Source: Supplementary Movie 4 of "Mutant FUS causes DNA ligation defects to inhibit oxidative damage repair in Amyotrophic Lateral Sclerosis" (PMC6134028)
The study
The authors examine what FUS, a protein mutated in some ALS patients, does in the repair of oxidative DNA damage and single-strand breaks, using human cell lines, patient-derived cells and motor neurons. XRCC1 is a repair protein that works in a complex with DNA ligase III.

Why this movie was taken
It is the condition without FUS knockdown, for comparison with a companion movie in which FUS is depleted by shRNA. HEK293 cells were transfected with GFP-XRCC1 (green) and, 48 h later, exposed to a low-intensity 365 nm laser along tracks, intended to cause mainly oxidative DNA damage. Green reports where XRCC1 is. Single panel, one colour, live imaging, stated as one image every 15 s for 5 min. No clock or scale bar is visible in the first and last frames; the moment of laser exposure is not marked there, and it is not stated whether the first frame precedes it.

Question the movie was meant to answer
Does the distribution of GFP-XRCC1 change after laser irradiation and, if so, where, how fast and for how long?

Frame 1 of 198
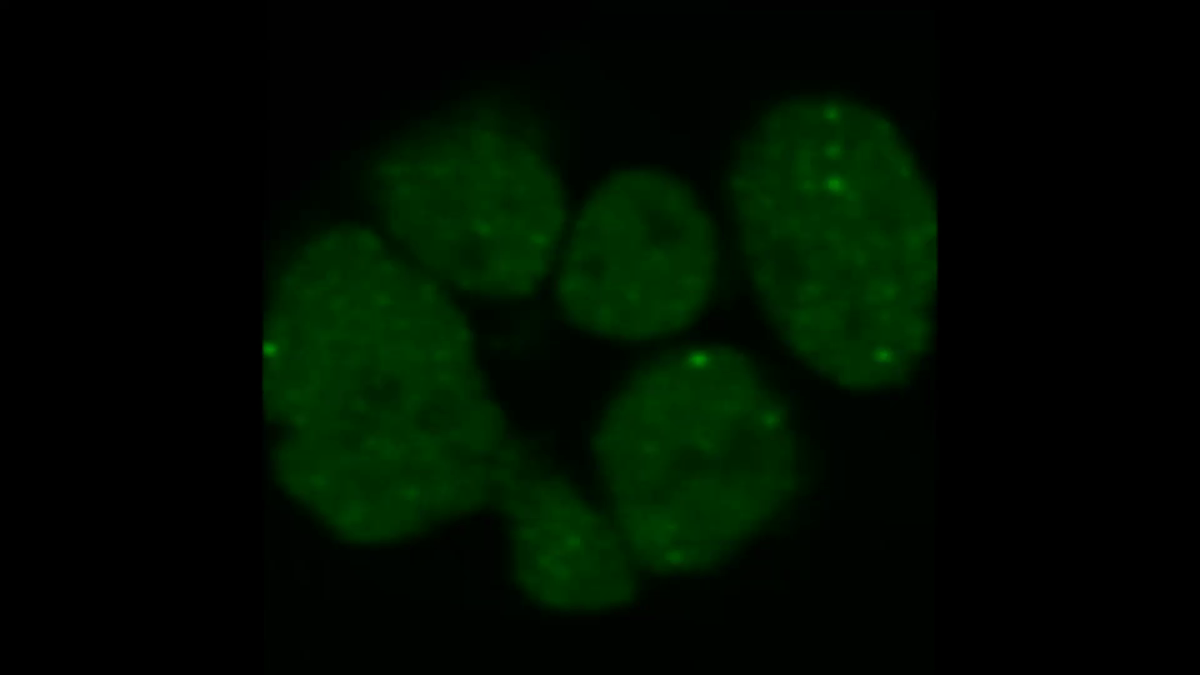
These HEK293 nuclei hold a mobile reserve of XRCC1, the scaffold for single-strand break repair, and most of it does not yet appear committed to damage. GFP-XRCC1 fills five large nuclei and one small one almost evenly, while the cytoplasm around them is nearly dark, as expected for an imported nuclear protein. The small nucleus tapers into a faint neck that meets the large left nucleus, so the two may be joined. XRCC1 is thinner in a few rounded patches, probably nucleoli.

From other work, oxidised bases are cut out by glycosylases and APE1, leaving nicks. PARP1 senses the nicks and builds poly(ADP-ribose), which XRCC1 binds, bringing polymerase β and DNA ligase III to fill and seal the gap. Because XRCC1 diffuses freely, it can reach new breaks within seconds. The laser tracks test this recruitment with FUS at normal levels; FUS also binds poly(ADP-ribose), so its depletion in the companion movie could alter the step.

No nucleus shows a continuous stripe of XRCC1, so this looks like the state before damage, or before recruitment becomes detectable. Several nuclei do carry small bright foci, including three roughly in a row in the large oval nucleus. These are probably spontaneous or replication-associated repair sites, or clusters of overexpressed protein; one frame cannot exclude very early laser-induced accumulation.

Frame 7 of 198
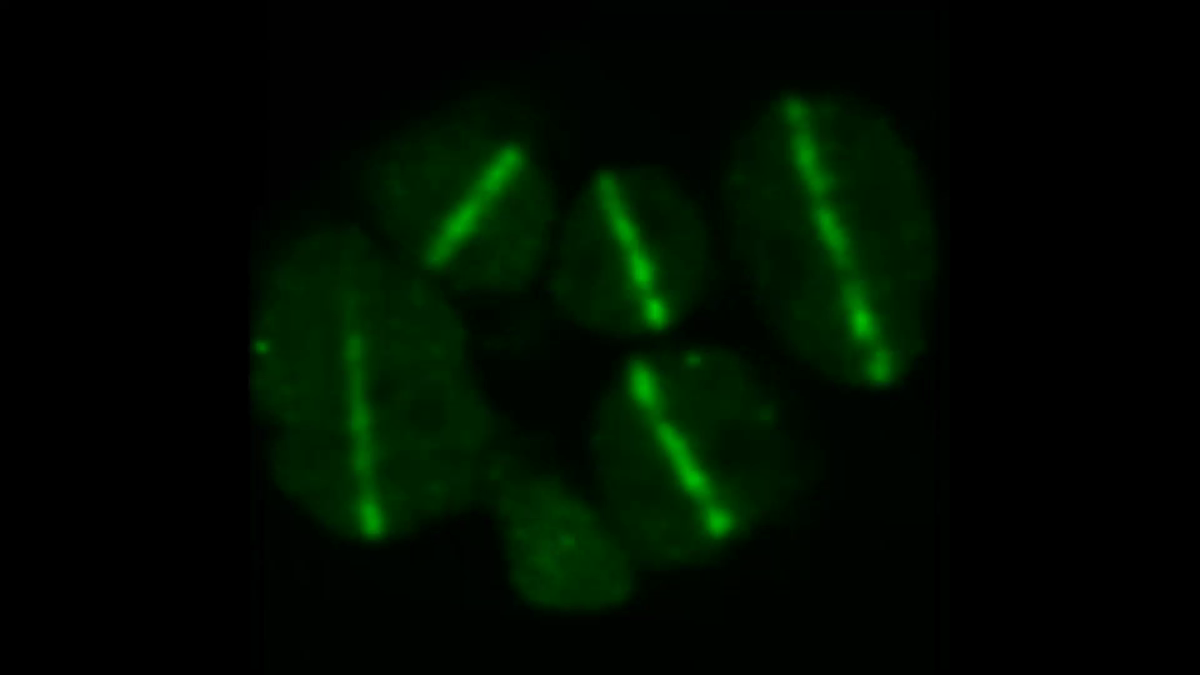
XRCC1 has moved out of the nucleoplasmic pool and onto damaged chromatin. Five nuclei now each carry one sharp stripe, while the nucleoplasm beside it has dimmed, so existing protein was captured; synthesis would be far too slow. The small sixth nucleus has no stripe and keeps most of its diffuse signal, so it was probably not irradiated, and general photobleaching cannot explain the dimming.

The likely mechanism is that freely diffusing XRCC1 is trapped by poly(ADP-ribose) made at the nicks, though neither is labelled here. Uneven brightness along the stripes may reflect chromatin density or laser dose. If images are 15 s apart, this probably took one interval at most, but the exposure time is unmarked.

Most earlier foci lie off the tracks, supporting frame 1 as pre-damage. Several have faded or vanished, including the upper row in the large oval nucleus, perhaps because their XRCC1 exchanges and was drawn to the tracks.

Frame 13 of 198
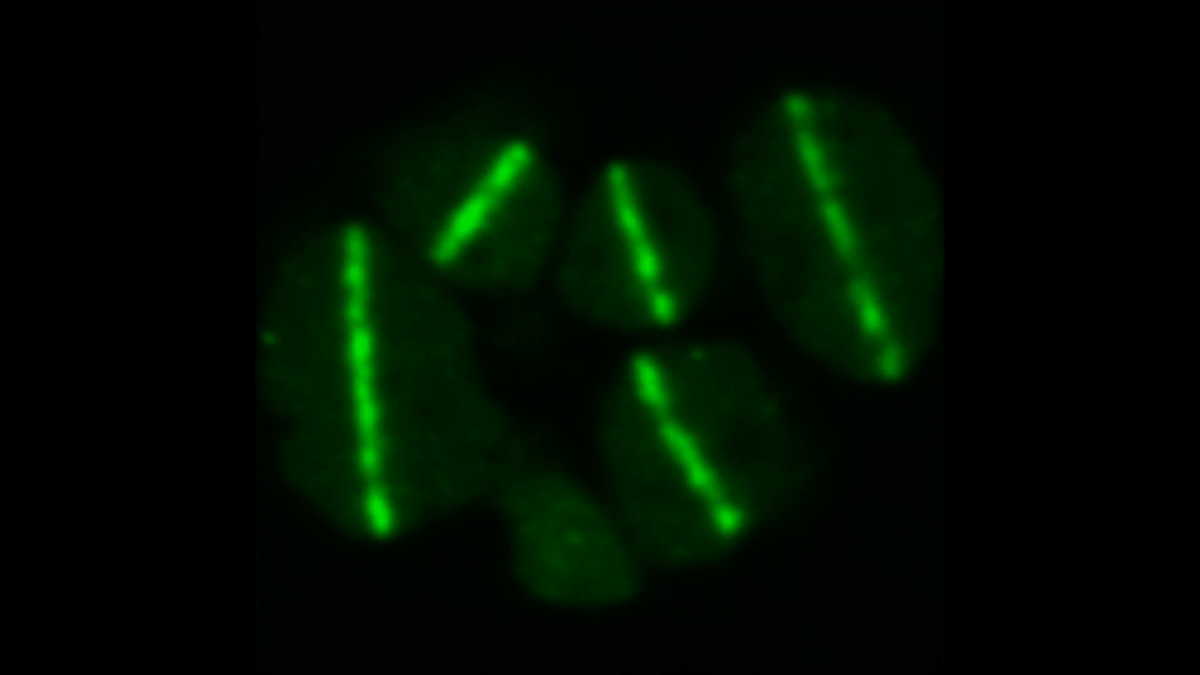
XRCC1 is still loading onto damage, but the nuclei are at different stages. In the large left nucleus the stripe has become more than three times as strong above its nucleoplasm and now spans the nucleus, reaching chromatin at the upper end where XRCC1 was barely detectable before. The surrounding nucleoplasm has dimmed by about 15%, as expected if the free pool is feeding the track. The upper-left track has gained about 60% and the middle and lower-right ones about a fifth to a quarter, whereas the rightmost has gained under a tenth and is nearest a balance between XRCC1 binding and release.

The simplest explanation is that the nuclei were irradiated one after another, with the left one last and still early in recruitment at frame 7. Its tapered stripe, which I put down to dose or chromatin, was therefore probably mostly timing. The change came as a single image step, so most loading takes roughly 15 s if the stated interval holds.

The small nucleus still has no stripe, yet its diffuse XRCC1 falls by about a tenth just as the large left nucleus loads. A neck links the two, so XRCC1 may be diffusing through it toward the new track; bleaching is the alternative. The stripes have hardly broadened, consistent with XRCC1 staying with the damaged chromatin. The focus at the left nucleus's outer edge has faded, supporting exchange with the free pool.

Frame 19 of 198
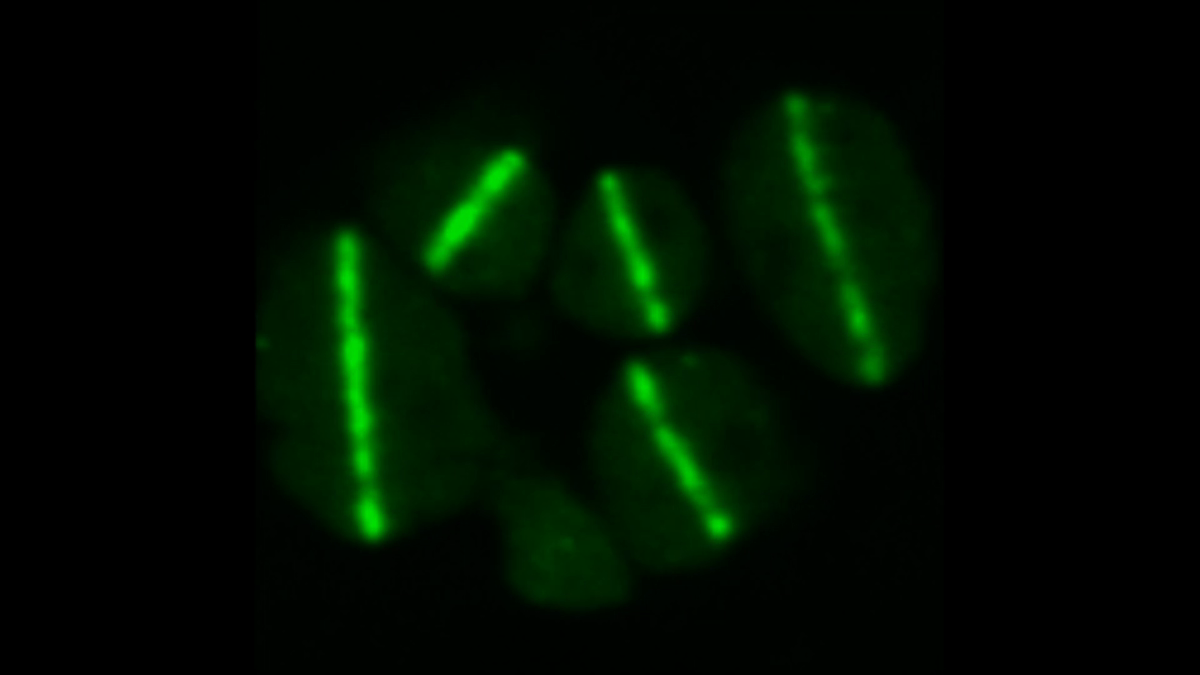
XRCC1 loading is levelling off in most irradiated nuclei. The large left track still gains about a tenth and the upper-left one about 5%. Their stripes fill in and look more even, which fits late-recruiting nuclei approaching a plateau as their free pool runs low. The middle, lower-right and rightmost stripes are steady to within a few percent, though the lower end of the rightmost one has dimmed slightly. A steady stripe need not mean immobile protein: in HeLa cells, XRCC1 bleached on a laser spot recovers completely within 24 s (PMC2039748).

The small nucleus loses another tenth of its diffuse XRCC1, and the end near its neck is now dimmer than the far end, which it was not before damage. This gradient toward the large left nucleus fits XRCC1 draining through the neck to the track there, so the small nucleus is probably a linked lobe and not an independent undamaged cell. Bleaching should have dimmed it evenly, though a slight tilt could also make a gradient.

The stripes stay narrow, so XRCC1 remains confined to the damaged chromatin, and the off-track focus in the lower-right nucleus continues to fade.

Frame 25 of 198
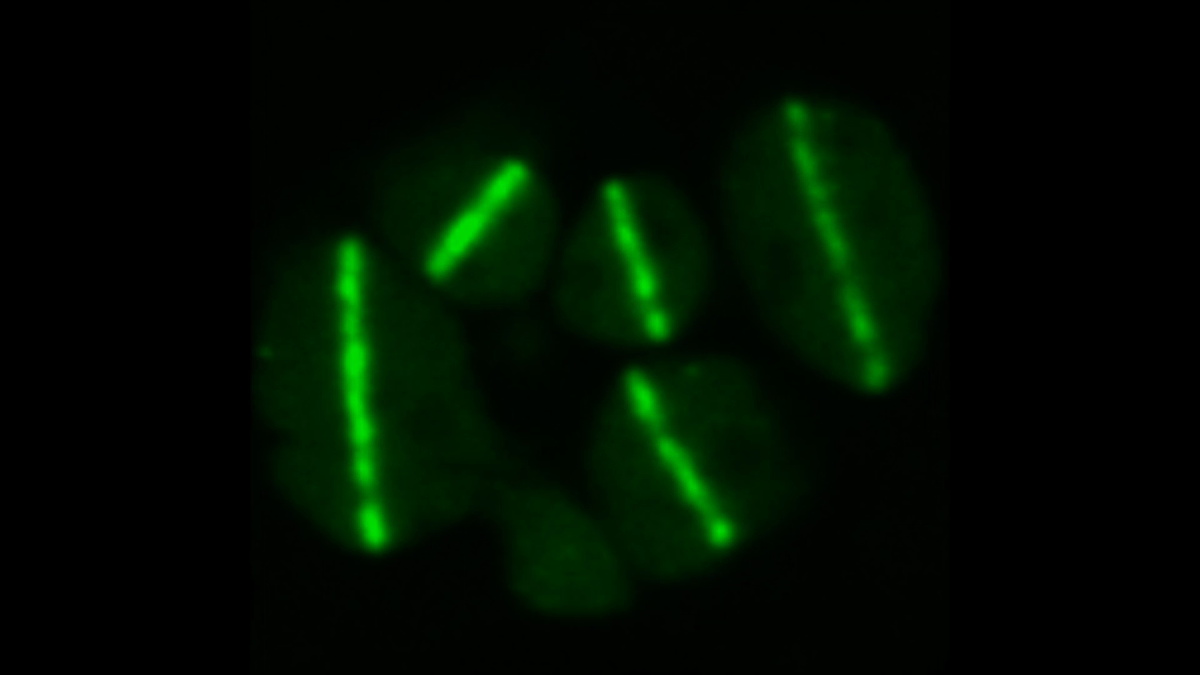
XRCC1 is now at its peak on four of the five tracks, and the rightmost nucleus is the first to show net release. The upper-left, large left, middle and lower-right stripes gain no more than about 2%. The rightmost stripe loses about 8% of its signal above the nucleoplasm, along most of its length. The nucleoplasm in that nucleus, and slightly in the others, is a little brighter, which favours XRCC1 returning to the free pool over bleaching. Falling poly(ADP-ribose) could explain this, but release does not show that the breaks are sealed.

The small nucleus without a track dims again, by about 7%, a smaller step than before. A decline that slows as its XRCC1 approaches the level in the large left nucleus fits equilibration through their neck better than steady bleaching. Its faint central focus is blurred in this image, probably by a small focus change, so the focus need not have disassembled.

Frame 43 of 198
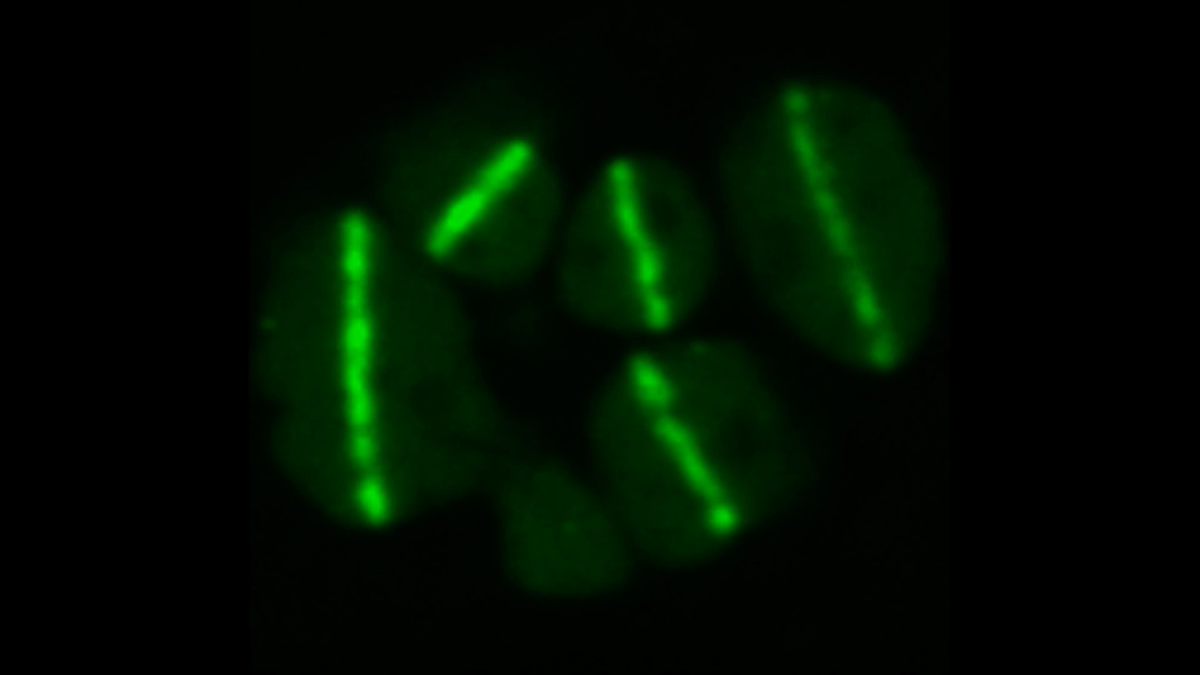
The irradiated nuclei have passed from capture to slow net release of XRCC1, and the free pool is refilling. Nucleoplasm beside the tracks brightens by roughly a tenth in most nuclei. Meanwhile the peak signal falls by about 14% on the rightmost and lower-right tracks, 8% on the middle one, and 3-4% on the upper-left and large left ones. Three image steps, about 45 s if the stated interval holds, have thus removed only part of the signal, much more slowly than it loaded. XRCC1 probably unbinds as poly(ADP-ribose) is trimmed and some nicks are processed, though neither is visible.

The stripes have also become slightly wider, by about 5-8% in most nuclei, so part of the fall in peak is XRCC1 spread over a broader band and not lost. The damaged chromatin itself may be loosening: in other work, domains marked at laser damage expand within seconds to minutes and chromatin relaxes in a PARP1-dependent way (PMC12913851). The lower-right stripe is more clearly divided and kinked, which fits such local chromatin movement or a focus shift.

The small nucleus has nearly levelled off, close to the level in the large left nucleus, with its faint central focus visible. That plateau argues against bleaching and for equilibration through the neck.

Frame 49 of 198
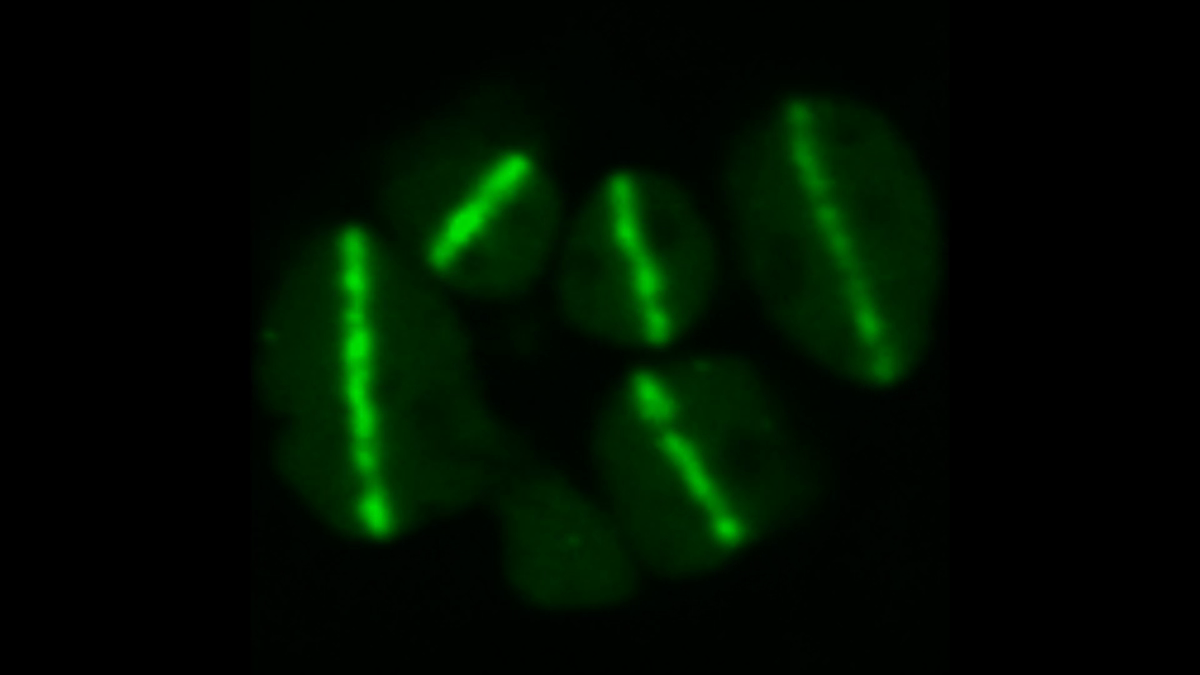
XRCC1 continues its slow net release, with only a small loss in this single image step. The large left and middle stripes lose about 4% of their peak, and the upper-left and rightmost slightly less. The upper-left one dims beside its brightest segment and at the end nearest the large left nucleus, while the brightest segment holds. Release therefore looks uneven along a track, perhaps because segments that received more damage keep more poly(ADP-ribose) or unsealed nicks; display saturation could also hide loss from the brightest part.

The nucleoplasm goes on brightening slightly, as expected if the released XRCC1 rejoins the free pool. The small nucleus without a track stays level, so bleaching contributes little now.

All nuclei shift together, so this is drift of the field or stage rather than chromatin movement. The stripes keep their width over this step, and the gap in the lower-right stripe persists, which makes a passing focus change a less likely cause. The faint foci in the small and lower-right nuclei are slightly clearer; with the drift, that is not evidence of new repair sites.

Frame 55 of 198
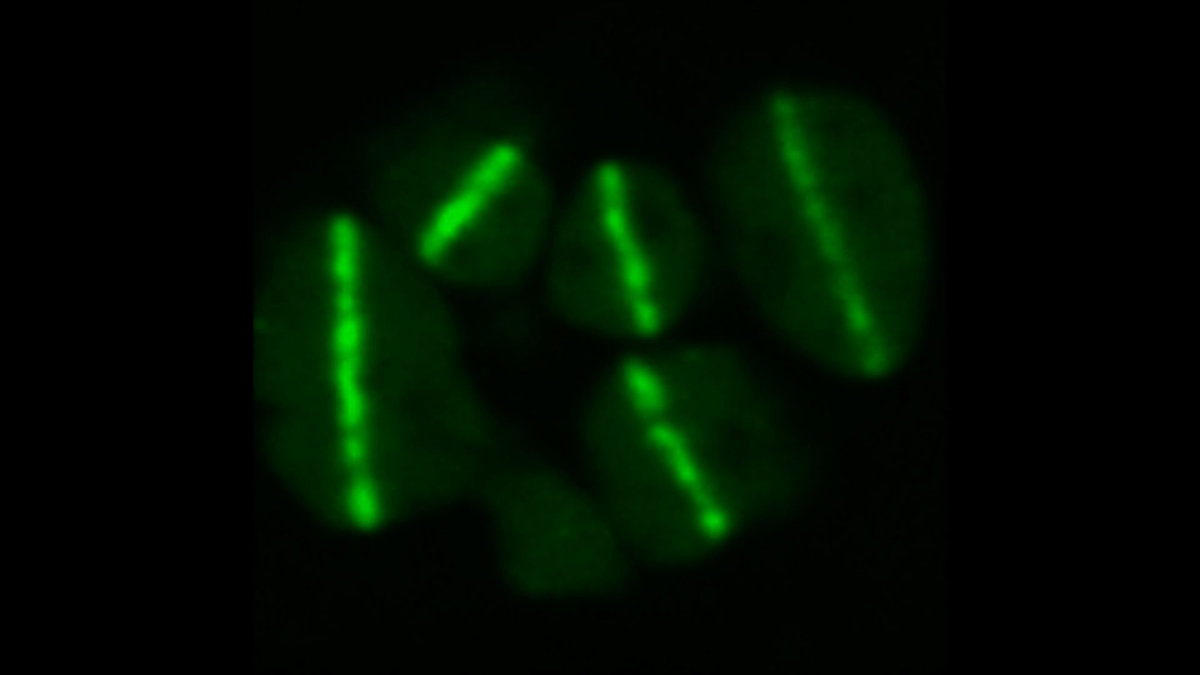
XRCC1 stays concentrated on the damaged chromatin, and any further net release in this interval is too small to separate from a slight focus change. The rightmost stripe looks marginally fainter and smoother, while the upper-left, large left, middle and lower-right stripes hold nearly the same strength, segment by segment. The faint foci in the small nucleus without a track and beside the lower-right track soften together as the whole field drifts again, which points to focus rather than simultaneous disassembly.

About eight image steps after the stripes appeared, or 2 min if the stated interval holds, XRCC1 therefore still marks every track. Most of the loading took one to three steps, so binding sites outlast recruitment by far. In other work, XRCC1 first gathers on poly(ADP-ribose) and is then held at the breaks after the polymer is degraded, through its second BRCT domain (PMC3784821). Individual molecules probably still exchange throughout.

The bright segment of the upper-left stripe and the break in the lower-right one both persist through the drift, so these differences along the tracks probably reflect local damage or chromatin.

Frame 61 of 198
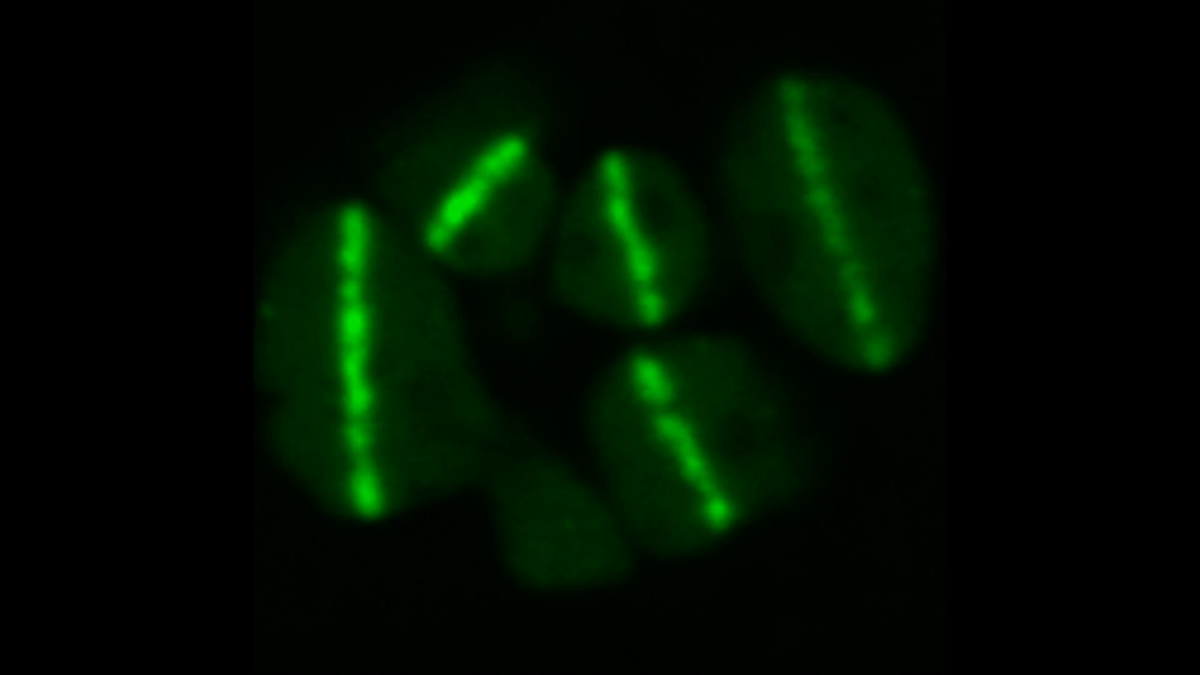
XRCC1 remains bound along all five tracks, with a slight further net release over this single image step. The large left, lower-right and rightmost stripes lose about 3-4% of their peak, while the upper-left one holds. Released protein is now visible in the free pool: the nucleoplasm of the large left, middle, lower-right and rightmost nuclei is about a fifth to a quarter brighter than at its lowest point just after loading, though it is still below the level before damage. The small nucleus, which has no track, does not brighten, so a change in illumination cannot explain this.

The stripes are also broader than when they loaded, by roughly a tenth or more in most nuclei, while the outlines of the nuclei have not blurred. XRCC1 is probably following damaged chromatin as it loosens, although movement within the band or light from other depths could contribute. The brightest segments and the break in the lower-right track stay put, consistent with binding sites fixed to chromatin.

The tiny focus in the small nucleus is a little clearer again, which supports a focus effect at frame 55. The focus at the large left nucleus's outer edge is better seen only because drift has brought it further into view; it remains much fainter than before damage.

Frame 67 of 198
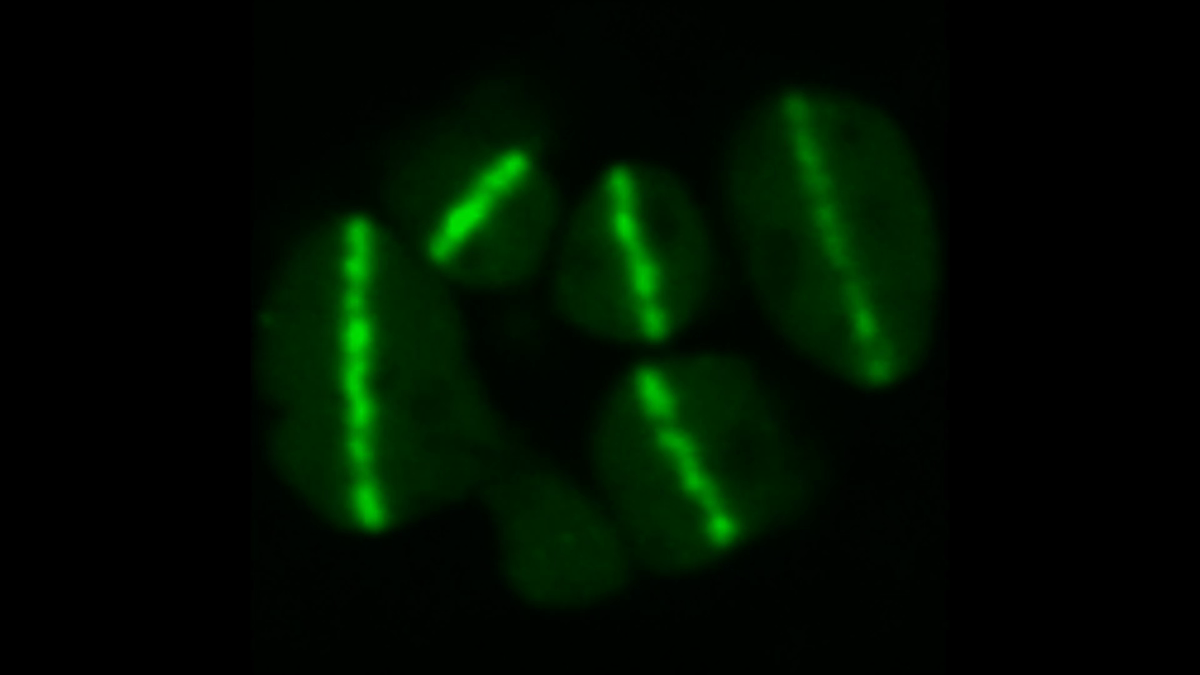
XRCC1 continues its slow net release, again clearest in the rightmost nucleus, where the peak of the stripe is now about 30% below its maximum and is falling through its middle while the surrounding nucleoplasm stays about as bright. Loss from the track alone suggests that XRCC1 binding sites are disappearing there, probably as poly(ADP-ribose) is trimmed and nicks are processed, since bleaching or defocus should dim the nucleoplasm too. The upper-left, large left, middle and lower-right stripes barely change in this step.

About ten image steps after the stripes appeared, or 2.5 min at the stated interval, all five tracks still hold XRCC1. The rightmost nucleus's lead now seems too large for an earlier start alone. It may have received less damage per length of track or cleared its binding sites faster.

The break in the lower-right track looks partly bridged, but small foci also soften as the field drifts, so this is probably focus rather than new recruitment.

